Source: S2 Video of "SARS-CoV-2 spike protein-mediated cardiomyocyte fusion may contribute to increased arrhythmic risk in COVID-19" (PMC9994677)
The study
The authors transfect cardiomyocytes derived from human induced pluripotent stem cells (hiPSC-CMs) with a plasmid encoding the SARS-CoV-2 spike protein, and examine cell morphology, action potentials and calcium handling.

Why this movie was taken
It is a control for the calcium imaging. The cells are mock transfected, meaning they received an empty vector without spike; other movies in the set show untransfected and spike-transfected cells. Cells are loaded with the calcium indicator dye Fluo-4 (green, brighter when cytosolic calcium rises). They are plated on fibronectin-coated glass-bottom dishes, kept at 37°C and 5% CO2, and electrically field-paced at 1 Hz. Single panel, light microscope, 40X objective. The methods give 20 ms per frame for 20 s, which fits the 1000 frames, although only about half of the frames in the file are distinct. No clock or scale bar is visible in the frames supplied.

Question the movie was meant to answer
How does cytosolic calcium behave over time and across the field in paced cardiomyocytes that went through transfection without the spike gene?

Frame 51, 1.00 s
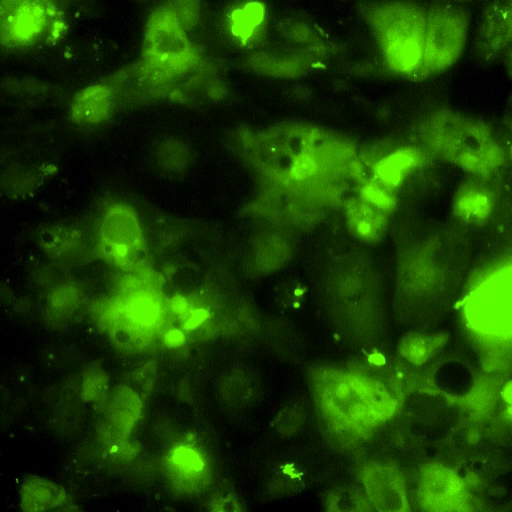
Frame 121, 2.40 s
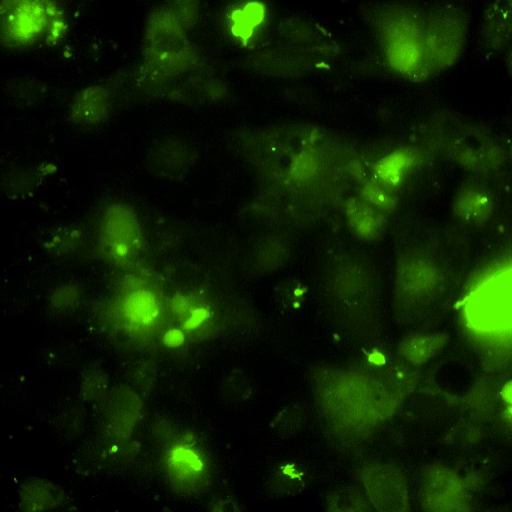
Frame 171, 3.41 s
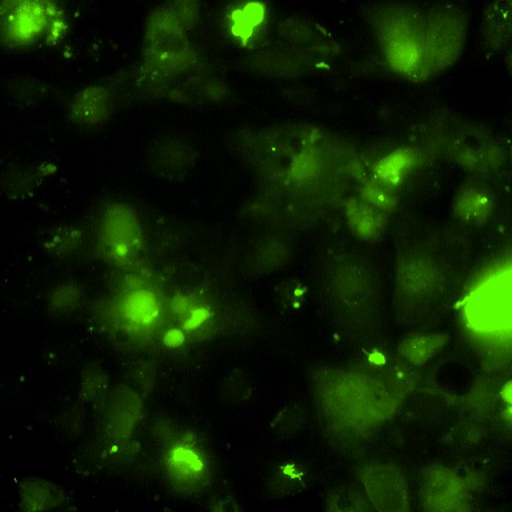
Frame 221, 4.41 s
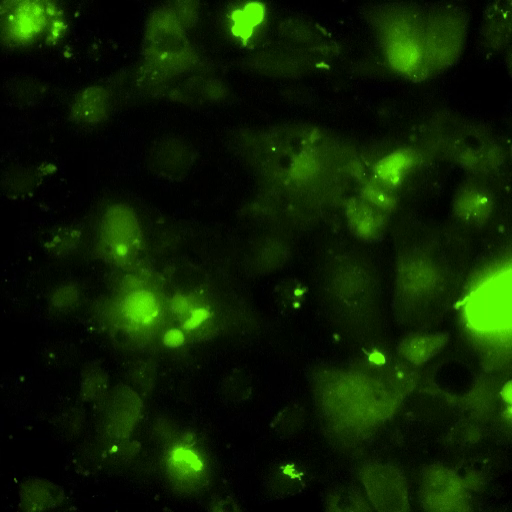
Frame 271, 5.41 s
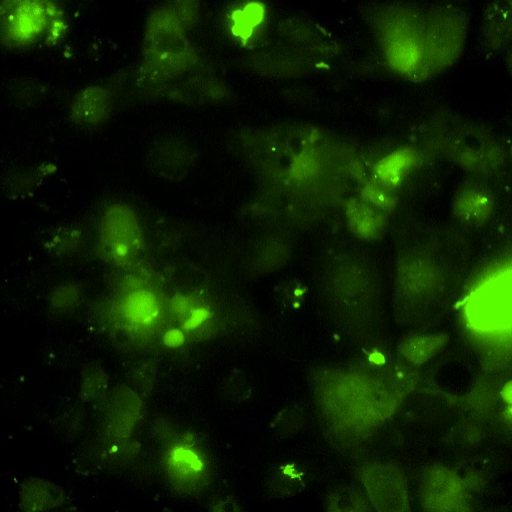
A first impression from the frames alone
Round intracellular spots absent on the upstroke but bright during decay: a delayed compartment, possibly the nucleus. Seen: in both cells a distinct round spot stands out from the cytoplasm during decay (1.00, 1.14, 3.99, 5.13, 8.00, 9.14, 13.13, 17.13 s), but during the upstroke it is lost in a nearly even cytoplasm (1.70, 5.71, 9.70, 13.71, 17.70 s). Its relative brightness therefore changes with beat phase, which a fixed thick region alone would not readily produce. Known: nuclear calcium often rises and falls more slowly than cytosolic calcium in cardiomyocytes. Inference: these may be nuclei or perinuclear zones clearing late. This differs from the oval cell, where the notes found no lag, so nuclear behaviour may differ between cells.

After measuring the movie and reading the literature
Round spots hold calcium longer than surrounding cytoplasm
In beating human heart muscle cells, some round spots that are probably nuclei fill with calcium later and empty more slowly than the cytoplasm around them on every beat, a delay already described in stem-cell-derived heart cells.

No nuclear stain or optical section exists for this movie, so what follows shows a delayed compartment, not a proven nucleus.

Calcium that enters a heart cell's nucleus through pores should rise late and leave late. The first reader suspected this in two cells of the mock-transfected control. In the large central cell and the end cell of the bright chain, a round spot stands out as the beat decays, while at the upstroke its contrast drops. The fair test compares the spot at equal cytoplasm brightness going up and coming down: fixed material, thickness or a display curve would give the same value both times. Instead the spot is dimmer on the way up by about 0.2 of its own rise in the central cell and 0.4-0.6 in the chain cell, in 2 of 2 spots and 19 of 19 beats each; cytoplasm patches compared with each other there give -0.07 to +0.06. The central result survives on unclipped pixels in 6 of 6 late beats. Tails are slower: 165-196 against 121-134 ms centrally, 188-244 against 137-177 ms in the chain.

Several results temper this. Both spots clip, the chain on every beat, so the 'vanishing' is partly saturation. The central spot is twice as bright as its surroundings at rest. Its peak is not later than the cytoplasm's; only the early rise and the tail are delayed, and hysteresis shrinks one frame later. Of seven spots I picked by eye, five lag clearly, one weakly and the oval cell not at all. Movement is at most 0.3 pixel; focus change is untested.

In other movies, bright round bodies picked from early frames lag clearly in untransfected cells (102/127), weakly in one spike movie (39/79) and not convincingly in the other (33/77, p=0.14). An earlier count that looked stronger chose spots from late frames and is withdrawn. The fifth movie barely beats. Transfection is therefore not needed; nothing is claimed for spike cells.

The nucleus is the likeliest identity for the central spot and less certain for the small chain spot. The source paper plots whole-cell or area traces only. The biology is established: slower nuclear transients with Fluo-4 and a nuclear stain in human stem-cell-derived ventricular cardiomyocytes, delayed nuclear waves in hiPSC cardiomyocytes, the same delay in adult rat cells at 1 Hz. The finding is real but ordinary. Its likely use is a caution: traces drawn over such spots would overstate transient duration.

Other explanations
1. Static bright material or a thick region: gives no hysteresis, so rejected as sole cause (0.18-0.59 measured). It does contribute an offset (central ratio about 2.1 at rest). About 2%.

2. Display saturation: real, and it exaggerates the 'disappearance' and the chain half-decay. Not the sole cause: the central lag survives on unclipped pixels and unclipped spots elsewhere show it. About 3%.

3. Contraction: lateral shift at most 0.3 px. Focus change is untested. About 5%.

4. Another slow compartment (mitochondrial cluster, ER, dye-filled vesicle): not excluded. About 10% central, 30% chain.

5. Fluo-4 behaving differently in the nucleus: a fixed calibration difference gives no loop; slow local buffering could. Untested here; an uncaging control in the hESC paper argued against it.

6. Wave arrival: patches on several sides agree in the two named cells. In other cells controls are less tidy: up to 0.10 in size at x270, x352 and x238, and up to -0.32 in the oval cell, so small lags there should not be read.

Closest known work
Nearest: PMC6466844 (opened). Human pluripotent stem-cell-derived ventricular cardiomyocytes, Fluo-4, 37°C, field-paced, Hoechst-marked nuclei, confocal line scan; nuclear rise and decay slower than cytosol, attributed to diffusion. Same: effect, dye, cell class. Differs: hESC-derived, 0.5 Hz, confocal with stain. Left as new: nothing beyond seeing it in widefield at 1 Hz, with the lag missing in a neighbouring cell.

PMC9448542 (opened): hiPSC-CMs, Fluo-4; nuclear calcium waves delayed relative to cytosol. Differs: drug study.

PMC6373492 (opened): adult rat ventricular myocytes, Fluo-4, 1 Hz; nuclear transient delayed with slower decay. Differs: species, confocal.

PMC5349585 (opened): control and EDMD iPS-cardiomyocytes; nuclear half-decay longer in EDMD cells. Differs: disease comparison, 0.25 Hz.

PMC4405540 (not opened, abstract only): nuclear transients in neonatal mouse cardiomyocytes.

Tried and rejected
My first blob counts (107/146, 141/153, 44/77, 62/88) are withdrawn as evidence, since spots were chosen from late-decay frames; early-frame selection replaces them. Dark blobs as a contrast do not lag (S2 50/165, S1 35/137, S3 15/52, S4 12/56), so the effect is specific to bright bodies, and brightness itself could carry part of it.

Contraction shift. Scaled-only fit: rms 8.5 central, 15.6 chain, against 1.9 and 0.6 for delayed plus direct parts; a delayed copy alone fits the central spot poorly (5.6), and fitted time constants hit their limit, so they are not used. Chain half-decay and peak ratio set aside because of clipping.

